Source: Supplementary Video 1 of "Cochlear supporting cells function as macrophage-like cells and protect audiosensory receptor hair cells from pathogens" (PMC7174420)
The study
The authors culture cochlear sensory epithelium isolated from newborn (postnatal day 2) mice, expose it to Theiler's murine encephalomyelitis virus (TMEV, an RNA virus) or to bacterial and other stimuli, and test how the hair cells and the non-sensory cells around them respond.

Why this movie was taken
It follows the living explant during TMEV infection, about 9–14 h after virus was added. The mice are presumably wild-type ICR; the caption gives no genotype. Single greyscale panel, Leica SP8 confocal, 63× oil objective, 488-nm laser, one image every 5 min, 37 °C, 5% CO2. No fluorescent marker is described. Red is pseudocolour added by the authors to mark hair-cell stereocilia, which look like inverted Vs. A bracket labels the hair cell (HC) layer. Supporting cells (Hensen's and Claudius' cells) lie above this layer in the display; the greater epithelial ridge side is below. No scale bar or clock is seen in the supplied frames, and no uninfected control is shown.

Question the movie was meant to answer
During infection, do the supporting cells and the hair cells with their stereocilia change in position or appearance, and if so, where and when?

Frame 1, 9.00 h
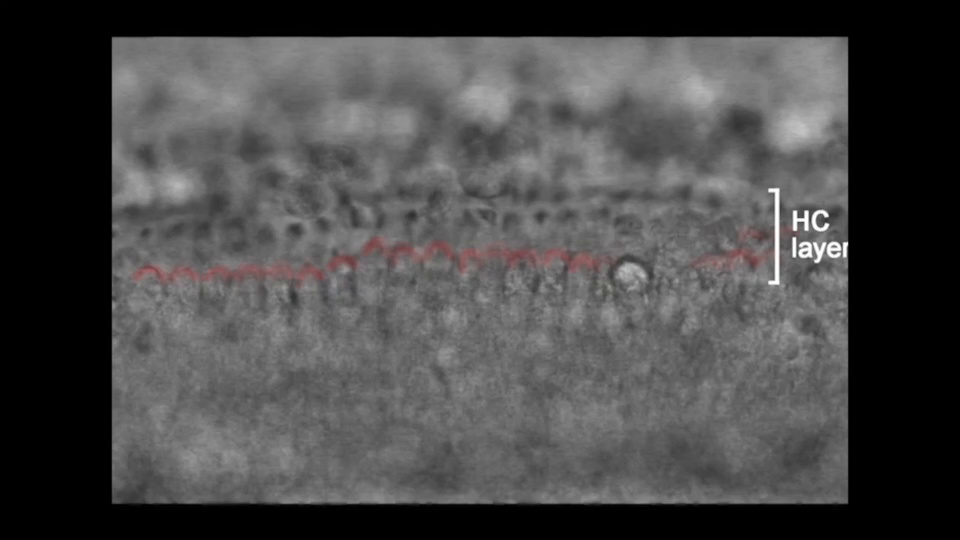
This is a living newborn organ of Corti, where sensory hair cells sit in a mosaic of supporting cells. Each hair cell carries actin-filled stereocilia that, when deflected toward their tallest row, open mechanotransduction channels. Supporting cells hold the hair cells in place, seal the epithelial surface and buffer ions; in other work they also remove dying hair cells. At postnatal day 2, mouse hearing has not begun, but the bundles are already oriented.

That order persists here 9 h after TMEV was added: most of the traced bundles form a regular row of chevrons whose points face the Hensen's and Claudius' cells, as planar polarity predicts. Small, evenly spaced profiles in the lateral part of the layer are probably other hair-cell or supporting-cell apices. The tracing is the authors' and marks shape, not a protein.

The row is not perfect. A round, refractile body, perhaps a bleb or a rounded cell, sits at its edge beside a stretch without traced bundles. Infection, dissection damage or culture stress could each explain it. The Hensen's and Claudius' cells are blurred, probably because they bulge out of the focal plane, so their individual borders are hard to judge. The experiment now asks whether infection makes these supporting cells move or change, and whether the hair cells stay in place.

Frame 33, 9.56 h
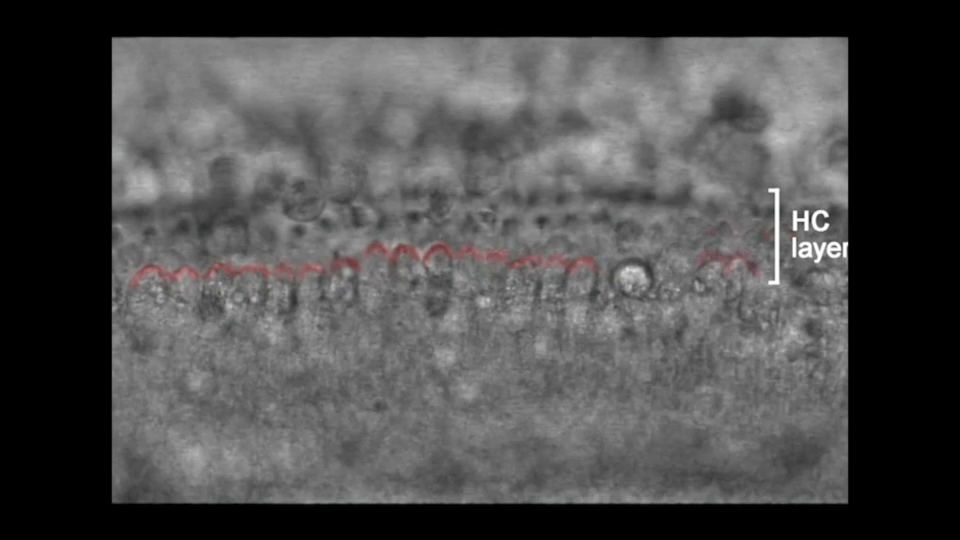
The hair cells hold their places while the supporting cells lateral to them begin to look different. The main row of chevrons keeps its position and its orientation, so its hair cells have stayed anchored, with no sign of the bundles collapsing. The round body beside the gap also persists without obvious growth, which argues against a rapidly expanding bleb.

In the Hensen's and Claudius' region, the pattern wavers at first, then changes more clearly in the last 10 min or so: a bright patch fades and rounded profiles stand out near the hair-cell border. The supporting cells may be rounding, swelling or shifting, through infection-driven remodelling or culture stress. But the granular cytoplasm below the hair cells also sharpens, so a small change of focus could contribute, and directed migration is not yet shown.

The traced bundles at the far end of the row come and go between frames, so they are not evidence of stereocilia loss.

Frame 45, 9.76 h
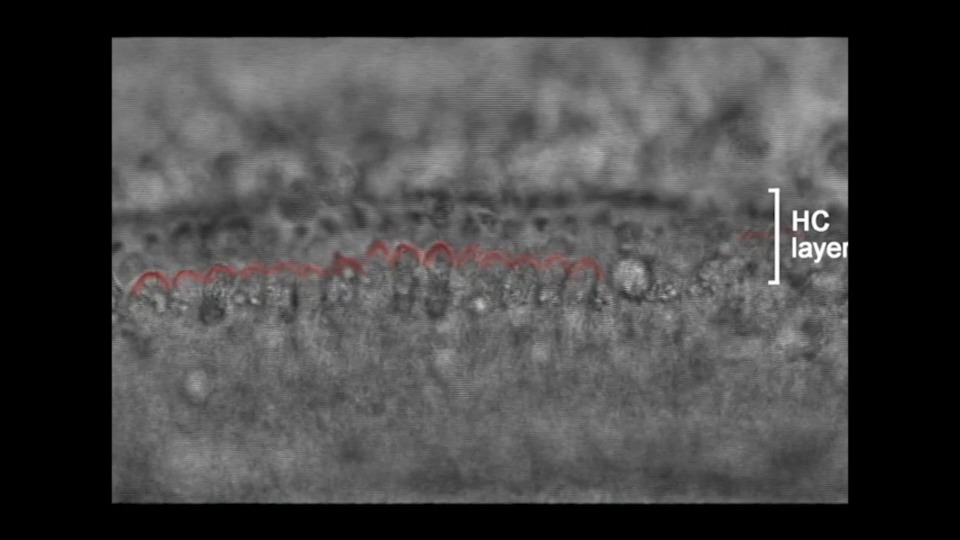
The supporting cells keep changing while the hair cells stay anchored. Over these 12 min a dark body among the Hensen's and Claudius' cells fades, and the rounded profiles at their border with the hair cells lose their outlines. The dark band marking that border keeps its place, so the supporting cells are not visibly invading the hair-cell layer. Their surfaces may be bulging and settling, or loosely attached cells may be shifting, probably through actomyosin or volume changes. The rounding suggested earlier now looks transient, not like progressive swelling.

The main row of hair-cell bundles keeps its spacing and orientation. The clearer scallops reflect partly the redrawn tracing, and the far-end tracing still jumps about, so neither shows bundle remodelling.

The round body beside the gap stays the same size, but its rim softens and its interior looks granular. That fits a rounded cell better than a clear, fluid-filled bleb, although a slight focus shift could produce the same look.

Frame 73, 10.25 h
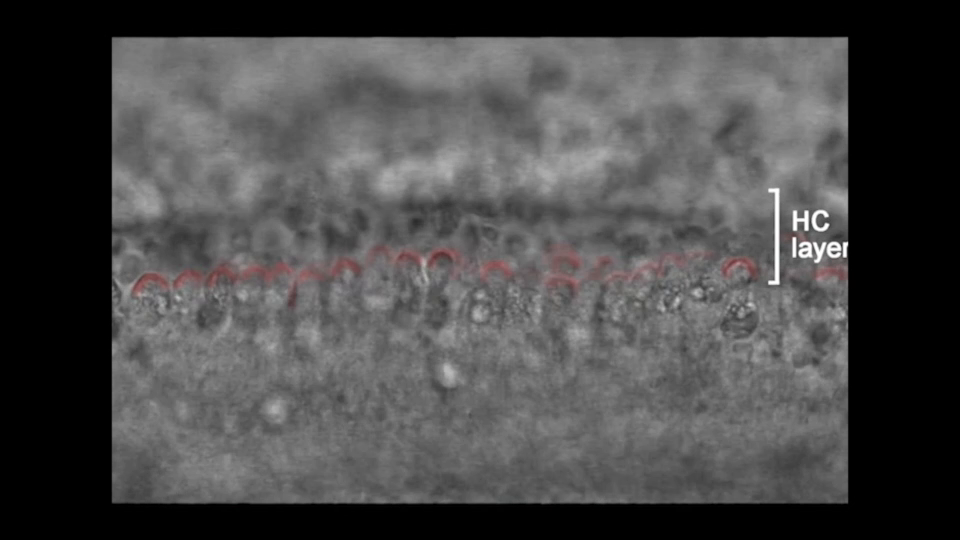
The supporting-cell border slides toward the hair cells, and a rounded body leaves the hair-cell row. Between 9.76 and 10.25 h the dark border of the Hensen's and Claudius' cells moves medially by up to nearly half a bundle spacing along its farther half, gradually rather than in one step, and by less elsewhere. The nearby bundles shift the same way but mostly less, keeping their orientation. One bright spot in the greater epithelial ridge shifts about as far as the border, while another hardly moves after 9.90 h. Tissue drift or tilt therefore explains at least part of the slide, and supporting-cell migration remains unproven.

The rounded body pales from about 9.83 h and is gone by 9.90 h, without shrinking first. It probably detached or burst, or dropped out of focus. Beside it, on the lateral side, a smooth pale disc about a quarter wider appears by 9.80 h, is crisp until about 9.92 h and fades by 9.97 h. The two are visible together, so the disc is a second body, perhaps a bleb or a swollen cell apex. Traced bundles later extend across the stretch beside the rounded body, so the apparent gap need not have meant lost hair cells. A dark, granular rounded body appears beneath a bundle farther along by 10.09 h, perhaps a stressed cell.

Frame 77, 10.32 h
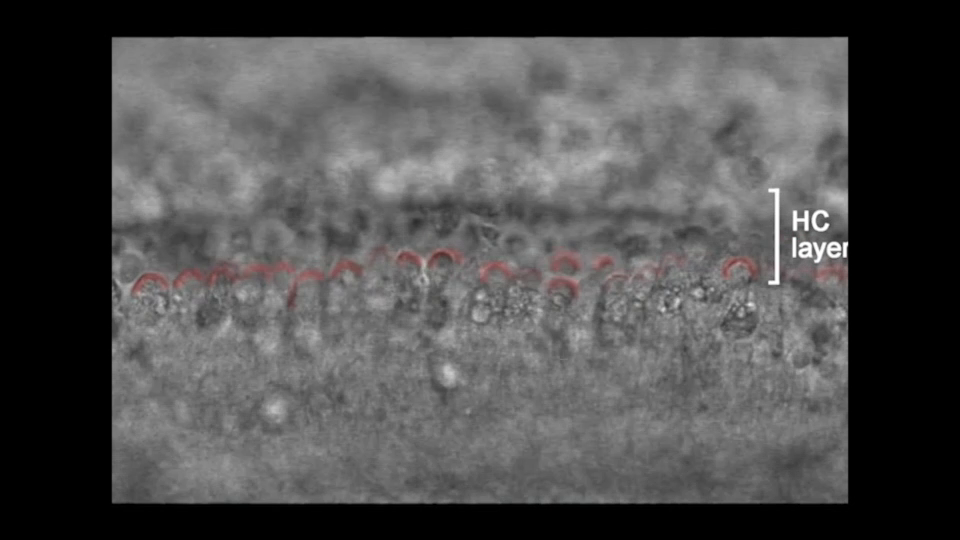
The organ of Corti largely holds steady over these 4 min, roughly one imaging interval. The dark border of the Hensen's and Claudius' cells moves by no more than about a twentieth of a bundle spacing. That is about what the slow medial slide of the previous half hour would add in so short a time, so this interval cannot tell whether the slide has stopped. Faint rounded outlines become a little clearer among these supporting cells, which could be slight surface bulging or a small focus change.

The hair cells remain anchored, and their main bundles keep their orientation. Bundle tracing farther along the row again thins in places and strengthens in others, without clear bundle movement beneath it.

The dark, granular body beneath one bundle keeps its size and position, so it is neither visibly swelling nor being expelled. Refractile granules nearby also persist; they are probably vesicles or vacuoles in stressed cells, but nothing here ties them to viral replication rather than culture damage.

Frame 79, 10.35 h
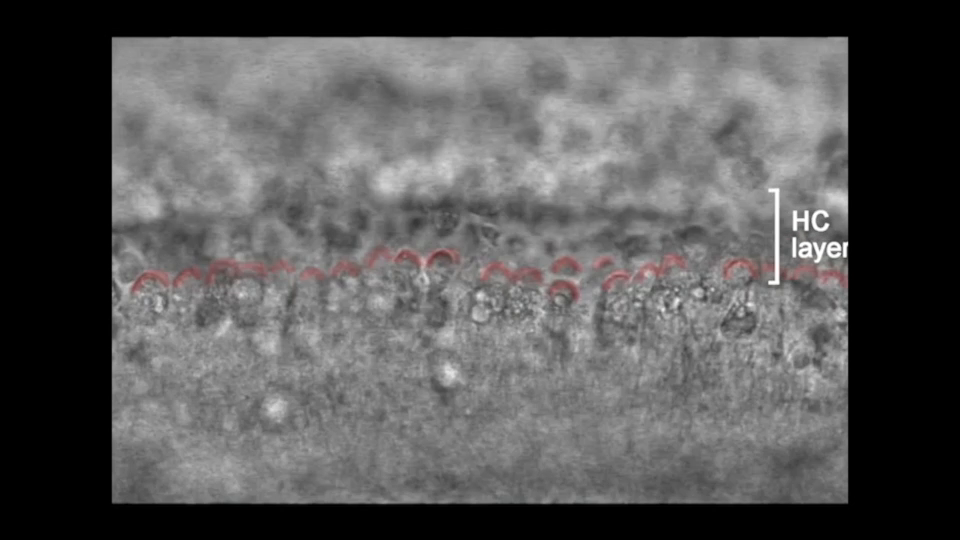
The organ of Corti barely changes over these 2 min, less than one imaging interval. The hair cells remain anchored, and the vesicle-like granules beneath them stay in place. Bundle tracing becomes more continuous along the farther part of the row, and a stray downward stroke disappears, all in a single step with no matching cell movement. This is redrawing, not stereocilia regrowth or reorientation, and it supports the earlier view that thinning of the trace there did not mean bundle loss.

The Hensen's and Claudius' cells shift only slightly in contrast, and their dark border with the hair-cell layer shows no step. Two minutes is too short to show whether its slow slide toward the hair cells continues.

The dark body beneath one bundle now shows a clearer flask-like outline, tapering toward that bundle. That would fit a hair-cell or neighbouring supporting-cell body still attached at its apex, rather than loose debris, but slightly sharper focus probably explains the clearer outline. It is neither swelling nor being expelled.

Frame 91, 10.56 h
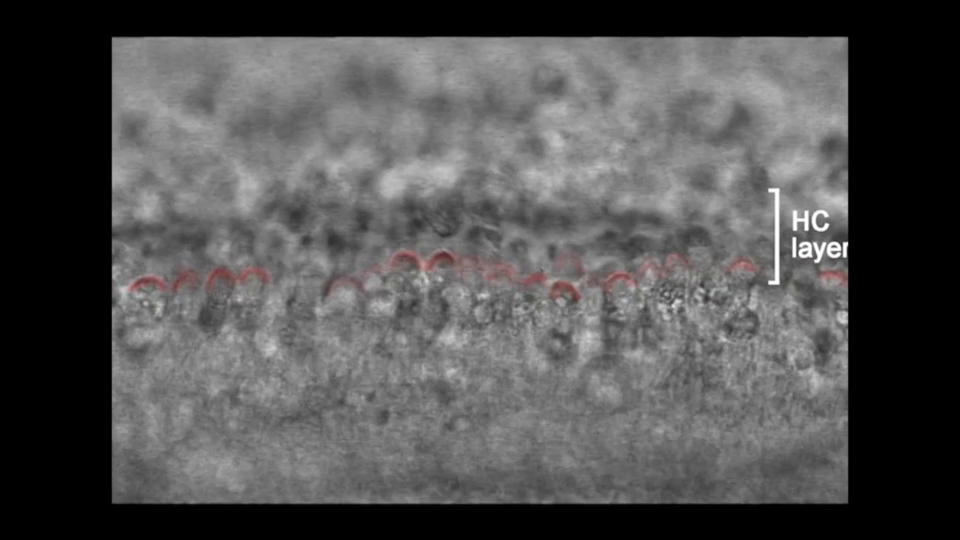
The hair cells stay anchored through a change that affects much of the organ of Corti at once. Little happens until about 10.49 h. Then, over the last few minutes, two bright spots in the greater epithelial ridge fade, vesicle-like outlines beneath the bundles blur, and a dark profile emerges below one of them. Such simultaneous change on the medial side fits the tissue rising or sinking through the focal plane better than many separate cell events, so the fading vesicles are not evidence of rupture.

The flask-shaped body loses its tapering neck and looks rounder and more granular, without leaving its place. It could be rounding up as a stressed cell, but the focal change weakens the earlier suggestion of an apical attachment.

The Hensen's and Claudius' cells show a darker, more broken border. It lies about a tenth of a bundle spacing nearer the hair cells along most of its length, while the greater epithelial ridge hardly shifts, so the slow slide of the border seems to continue. Bulging, spreading or tilt could each produce it, and no single cell is seen to advance. The strongest bundles keep their orientation, and missing traces elsewhere do not establish stereocilia loss.

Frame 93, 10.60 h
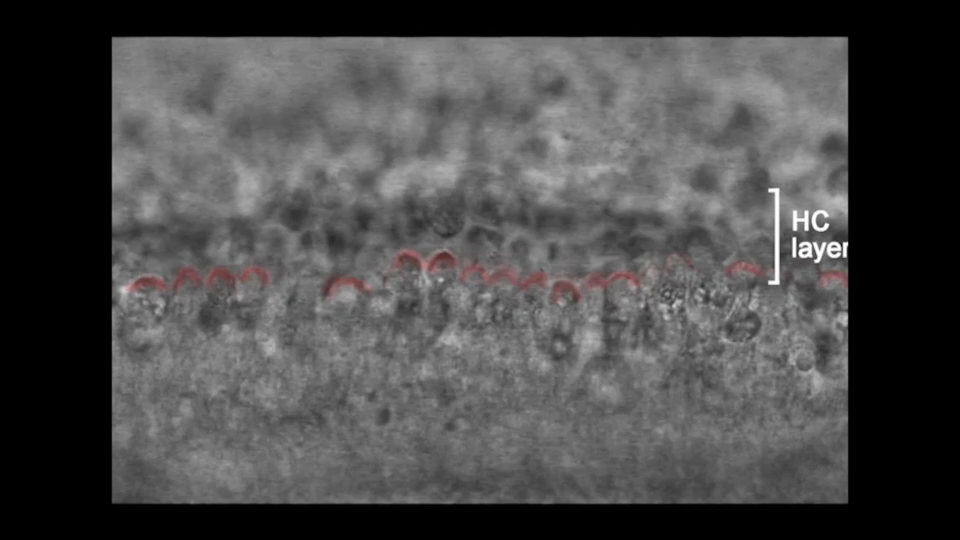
The hair cells keep their places and the bundle row does not reorganise; everything that changes does so in one step after 10.58 h, consistent with a single new image. Several bodies at different depths sharpen together: a rounded profile in the lateral hair-cell layer, close to the supporting-cell border, gains a fuller outline, and a small vesicle-like ring beneath the far end of the row becomes crisper. A slight focus shift explains this more simply than simultaneous swelling, although the lateral profile could be a cell rounding up.

The flask-shaped body again shows fine streaks running up toward its bundle, so its apparent rounding at 10.56 h was probably focal. The dark profile beneath another bundle looks smaller, with a bright centre, but its identity remains unclear.

Among the Hensen's and Claudius' cells, some dark profiles gain contrast without moving closer, and the border holds. Stronger and weaker bundle traces again reflect redrawing.

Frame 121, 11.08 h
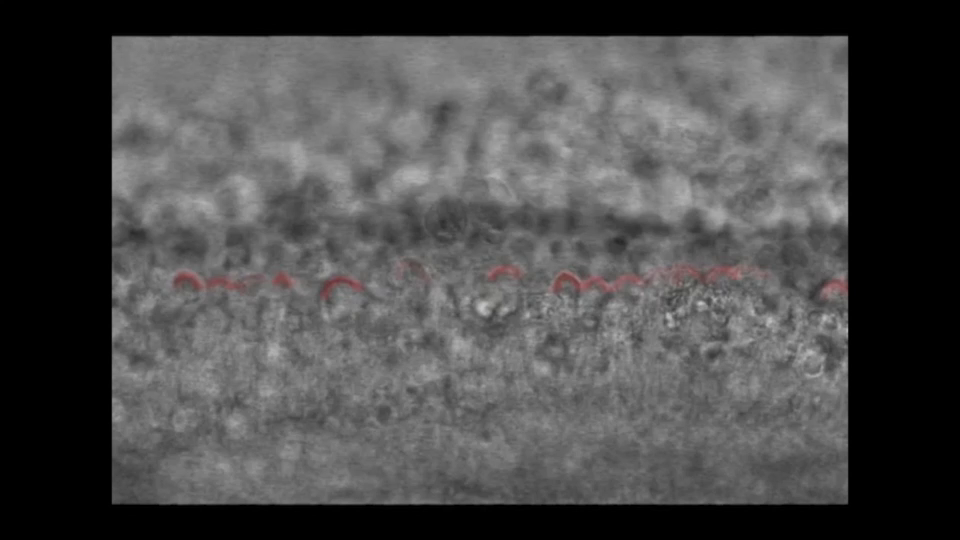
The supporting cells change in texture while most hair cells hold their line. Among the Hensen's and Claudius' cells, smooth contrast gives way to many rounded profiles, and their border with the hair-cell layer becomes more scalloped, most clearly by 11.08 h. These cells may be rounding or bulging individually. The border also slides medially by about a fifth of a bundle spacing, roughly twice the shift of the greater epithelial ridge, but traced bundles move about as far in places, so no invasion of the hair-cell layer is shown.

The flask-shaped body is sharp until 10.75 h, then pales to a soft ring and is lost by about 11.00 h. That fading over several images fits swelling and lysis of a stressed cell, or its sinking out of focus; no expulsion is seen. Meanwhile a refractile body emerges beneath the middle of the bundle row from 10.84 h and brightens, possibly a bleb or vacuole.

Nearby, two prominent bundle traces fade in turn from about 10.94 h, and no clear chevrons remain beneath them. Local bundle damage is possible, but tissue tilting through the focal plane is equally plausible, since the profile in the lateral hair-cell layer also pales into a thin ring.

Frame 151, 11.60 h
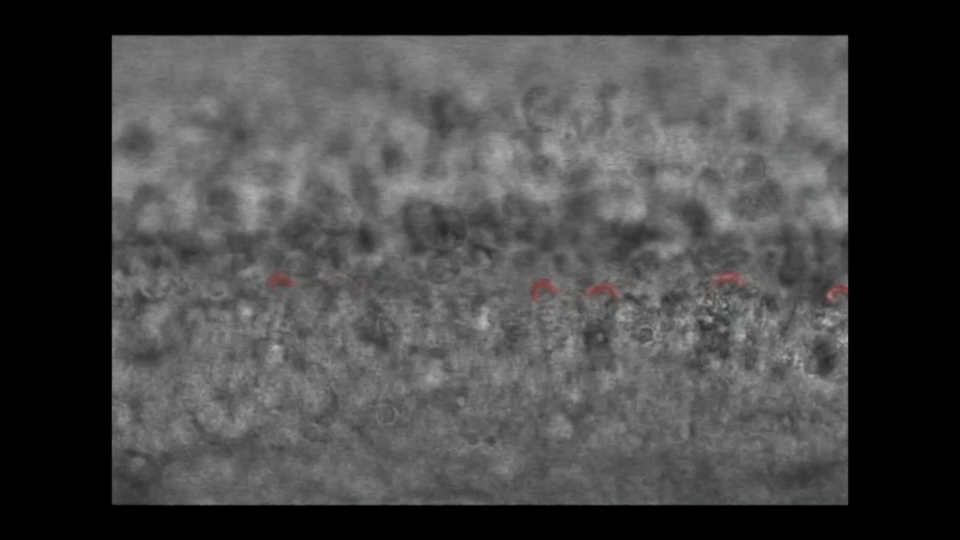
The Hensen's and Claudius' cells now seem to encroach more clearly on the lateral edge of the hair-cell layer. Their smooth dark border holds until about 11.26 h, then breaks into irregular lobes. A bright lobe appears on the hair-cell side at 11.43 h and persists, while the small lateral profiles lose their outlines. Over these 30 min the border slides medially by nearly half a bundle spacing beside that lobe, though by much less elsewhere; the greater epithelial ridge shifts by about an eighth. Supporting cells could be bulging or spreading over those apices, probably through actomyosin remodelling. Tissue tilting through focus remains possible, and no single cell can be followed across.

The hair-cell bundles drop progressively from the tracing, leaving about five short arcs, and one prominent bundle is lost only at 11.60 h. This sustained decline suggests bundles being covered, disordered or sinking out of focus; it does not prove stereocilia loss.

Beneath the row, the refractile body dims from 11.43 h as dark, granular patches and vesicle-like rings emerge, perhaps in stressed cells. Nothing shows whether the virus is responsible.

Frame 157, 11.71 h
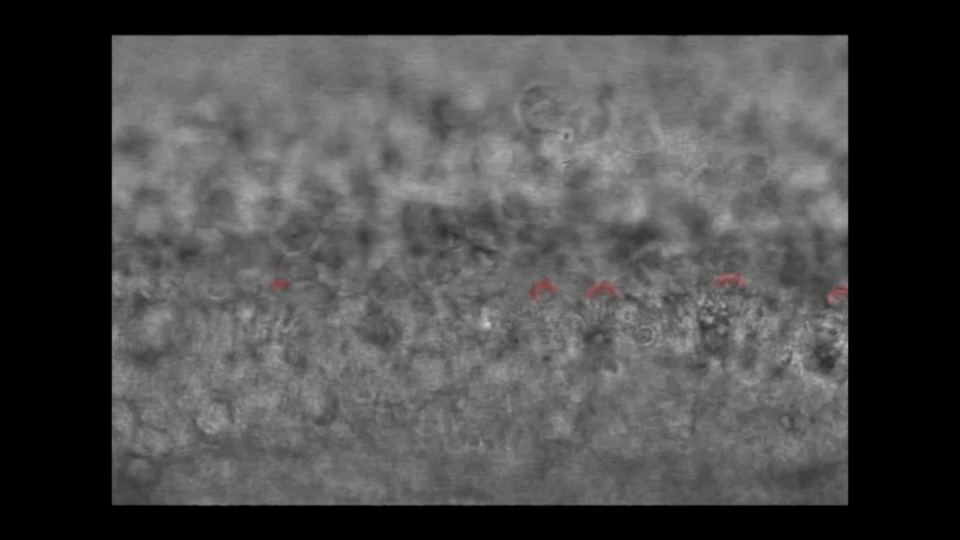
The supporting cells' apparent encroachment becomes more local: pale, rounded outlines become clearer between the Hensen's and Claudius' border and one isolated hair-cell bundle, while the dark border there pales. Supporting-cell surfaces may be bulging over the lateral hair-cell apices, but no cell can be followed crossing the border, and there is no clear advance elsewhere.

That bundle's tracing shrinks from an arc to a short bar, step by step to about half its area by 11.71 h, and a faint neighbouring trace disappears. The hair cell may be getting covered or its bundle going out of focus; stereocilia loss is not shown. The other four traced bundles keep their positions and orientation, so their hair cells remain anchored.

Farther out among the supporting cells, a large rounded body and a small refractile granule beside it sharpen, while a granular profile nearer the border fades and a vesicle-like ring in the greater epithelial ridge is lost. These mixed changes fit a focal shift or tilt. The dark, granular bodies beneath the bundles persist without visible expulsion.

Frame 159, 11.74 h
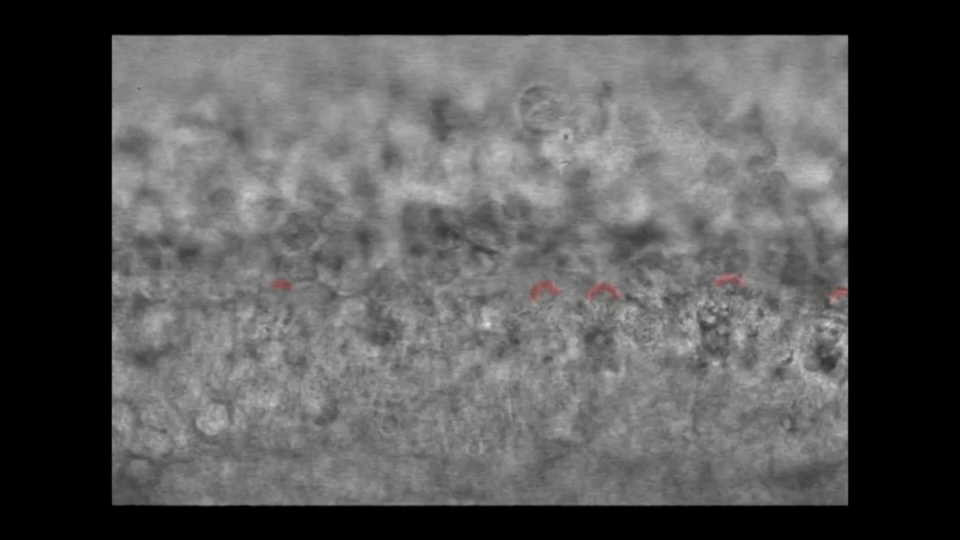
The organ of Corti keeps its layout through this interval, and everything that changes does so in one step after 11.73 h, consistent with a single new image. All five traced bundles keep their places and orientation, including the isolated one reduced to a short bar, so these hair cells remain anchored and the recent decline in traced bundles pauses.

The supporting cells make no further inroad. The pale outlines beside the isolated bundle stay where they were, while a curved cell edge and a rounded profile emerge farther out among the Hensen's and Claudius' cells. Beneath the bundle row, a vesicle-like ring loses its outline as a neighbouring dark body becomes rounder with a paler centre, and faint rings appear in the greater epithelial ridge.

Such scattered gains and losses, with brighter contrast overall, fit a small focal shift better than simultaneous vesicle rupture and cell rounding. The granular bodies persist without expulsion, so stressed cells probably remain in the epithelium.

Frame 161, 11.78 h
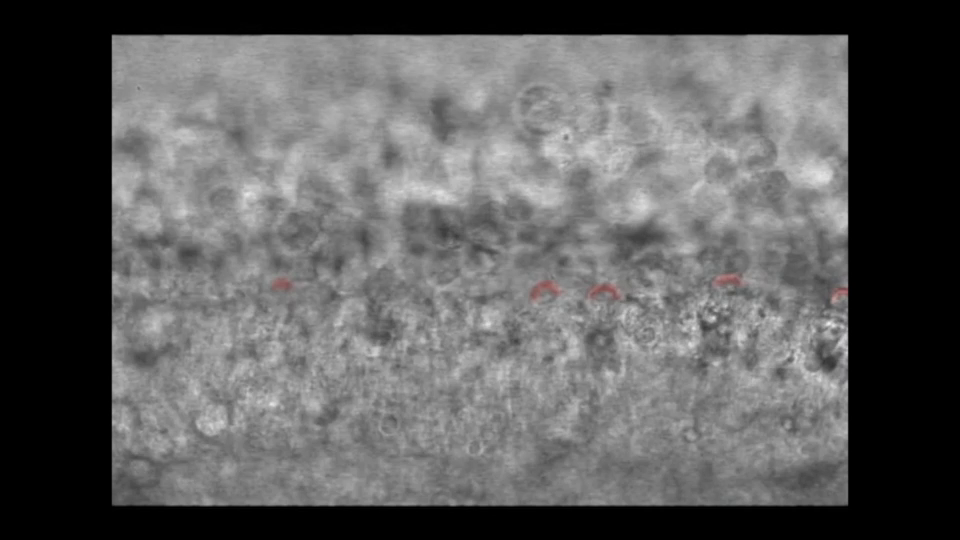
The Hensen's and Claudius' cells now show a cluster of rounded bodies far from the hair-cell border. The curved edge noted at 11.74 h resolves as the side of one of them, and two neighbours, one granular inside, gain clear outlines. They were already faintly visible and do not move, so these are probably rounded or bulging supporting cells coming into focus rather than cells rounding up within minutes. Rings beneath the bundle row and in the greater epithelial ridge sharpen in the same single step after 11.76 h, which supports a focal shift.

The pale outlines beside the isolated bundle become fainter, and no cell advances across the border there, which weakens the case for local encroachment. All five traced bundles keep their places and orientation, so their hair cells remain anchored. The dark, granular bodies beneath them persist without visible swelling or expulsion, so any stressed cells are still retained.

